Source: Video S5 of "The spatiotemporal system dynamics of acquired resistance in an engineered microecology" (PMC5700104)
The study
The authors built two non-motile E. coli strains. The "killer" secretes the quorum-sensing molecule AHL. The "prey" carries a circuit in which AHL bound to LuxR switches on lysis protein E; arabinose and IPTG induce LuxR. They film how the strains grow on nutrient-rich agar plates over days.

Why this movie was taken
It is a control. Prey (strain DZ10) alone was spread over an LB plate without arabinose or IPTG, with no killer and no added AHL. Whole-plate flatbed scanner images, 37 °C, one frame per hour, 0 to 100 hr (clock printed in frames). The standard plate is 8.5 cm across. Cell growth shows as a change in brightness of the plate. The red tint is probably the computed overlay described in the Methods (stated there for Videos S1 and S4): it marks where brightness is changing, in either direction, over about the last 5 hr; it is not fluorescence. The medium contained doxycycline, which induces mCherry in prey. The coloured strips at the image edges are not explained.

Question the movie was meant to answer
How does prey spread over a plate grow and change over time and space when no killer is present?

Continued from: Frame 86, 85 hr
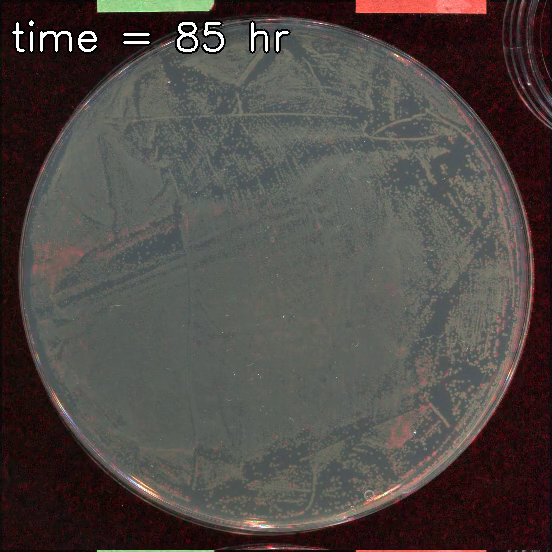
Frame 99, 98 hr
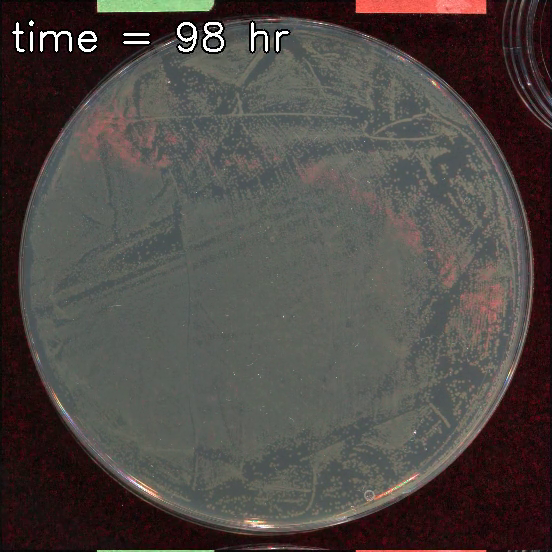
The prey are still being crossed by the late dimming, which now forms a broken arc through the remaining rimward lawn. Beyond the narrow strip, it advances about 1–2 mm per hour, crossing the late patch and reaching colonies near the rim by 98 hr. The patch beyond the channel becomes marked from about 92 hr, so the breakup I described at 85 hr probably reflected too little lawn to reveal the front, not a failing process.

The arc keeps its rough alignment across early lawn, late patches and sparse colonies, which argues against each area reaching its own starvation deadline. Its pace has not steadily declined, as simple diffusion from one source would predict. In this outer region dense colonies dim most and the gaps hardly at all, so prey themselves are changing. A self-renewing chemical or lytic relay fits well, for example alkaline waste from amino-acid use, but nothing here reports it; drying of the film remains possible.

Meanwhile, the lawn swept first has slowly brightened since about 90 hr, regaining on average a third of its loss. Survivors may be growing on released nutrients, or the film may be changing texture. Thus, prey lawns can dim and partly recover late without any killer.

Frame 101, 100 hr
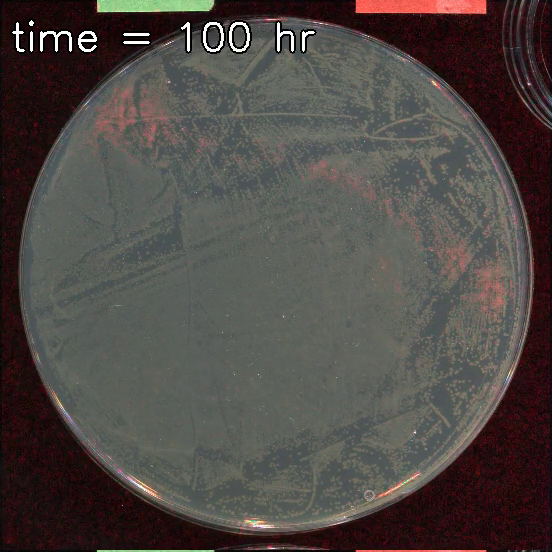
The late dimming is still crossing the prey when the movie ends. Beyond the narrow strip, its marked zone moves about 3–4 mm rimward in two hours, clearing from the swept side as it enters sparser colonies. Along the early lawn's outer margin it shifts much less and fades, so my 98 hr point about undiminished pace holds only for some sectors. Uneven pace suits a chemical or lytic relay through patchy prey, but local differences in agar thickness or drying could do the same. In the patch beyond the channel, the signal withdraws from one end and persists at the other, so the change passes partly along the rim.

Swept film and colonies remain, and the gaps stay open. The first-swept lawn keeps the modest brightening that began near 90 hr; it is uniform, without the distinct new colonies that appear behind the ring in Video S4, so resistant survivors are not visibly breaking through here.

Prey alone therefore grew where seeded, slowed by about a day, then persisted without wholesale clearing. Late, partial loss of scattering can occur without a killer, but its cause is unresolved; viability counts and an unseeded plate would help.

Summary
Prey are non-motile *E. coli* that feed on nutrients diffusing through the agar and gain ground only by dividing and pushing. Without inducers or AHL, their lysis circuit should stay off apart from leak. Detectable growth emerged by 7 hr and covered much of the plate by 8–12 hr, each patch thickening where it was seeded. Ragged, straight-edged gaps filled as scattered islands, so sparse founders were probably catching up. The early lawn thickened at a nearly steady rate to about 15 hr, then growth slowed across the whole plate at 15–19 hr, probably through nutrient depletion. Areas that appeared three to six hours late reached their plateau only one to two hours late. The film then stayed, with fixed outlines, brightening slightly and becoming warmer in tone through 62 hr. From about 65 hr a patch inside the early lawn dimmed. The dimming became a ring by 72 hr and then a broken arc moving rimward at roughly 1–3 mm per hour, still under way at 100 hr. It removed roughly an eighth of the prey signal; film and colonies persisted behind it, and the first-swept lawn partly brightened again after about 90 hr.

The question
Prey alone grow where they are seeded, form an uneven but dense lawn within about 12–15 hr, slow by 16–23 hr, and then persist with nearly fixed outlines to 100 hr. Their patchiness comes mainly from seeding, and open gaps are not invaded. The movie answers clearly for growth and spatial pattern (7–15 hr), slowing (15–23 hr) and absence of wholesale clearing (23–100 hr). It answers only partly for late behaviour: the moving dimming from about 65 hr shows that prey plates can lose scattering without a killer, but not why. Scattering cannot separate live from dead cells, so partial or low-level lysis stays possible. The authors list five biological replicates, but only one plate is shown, so we cannot tell whether the late wave recurs.

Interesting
1. A dimming wave sweeps through long-arrested lawn (65–100 hr). I am confident that it moves and that denser prey dim most while gaps hardly change, but not of its cause: a chemical or lytic relay, cell shrinkage or drying of the film remain possible. A similar ring spreads around the killer in Video S4, from about 40 hr, so such rings need not by themselves report AHL killing. Compare unseeded and humidified plates and a strain lacking protein E; sample ahead of and behind the front for viability, pH and contaminants.

2. Growth stopped more synchronously than it started (7–23 hr): late, sparse areas began up to six hours late but finished only one to two hours late. A shared, diffusing limit such as nutrients could explain this. I am confident of the order, but less so of the reason. Seed a density gradient at one time, and vary agar depth or nutrients.

3. The lawn and colonies slowly became brighter and warmer in tone after growth slowed (23–62 hr), most where prey were dense. Slow growth or cell pigment, including mCherry, is possible; drying of the agar alone fits less well. My confidence in the cause is low. Omit doxycycline, use prey lacking mCherry, and measure fluorescence and cell counts.

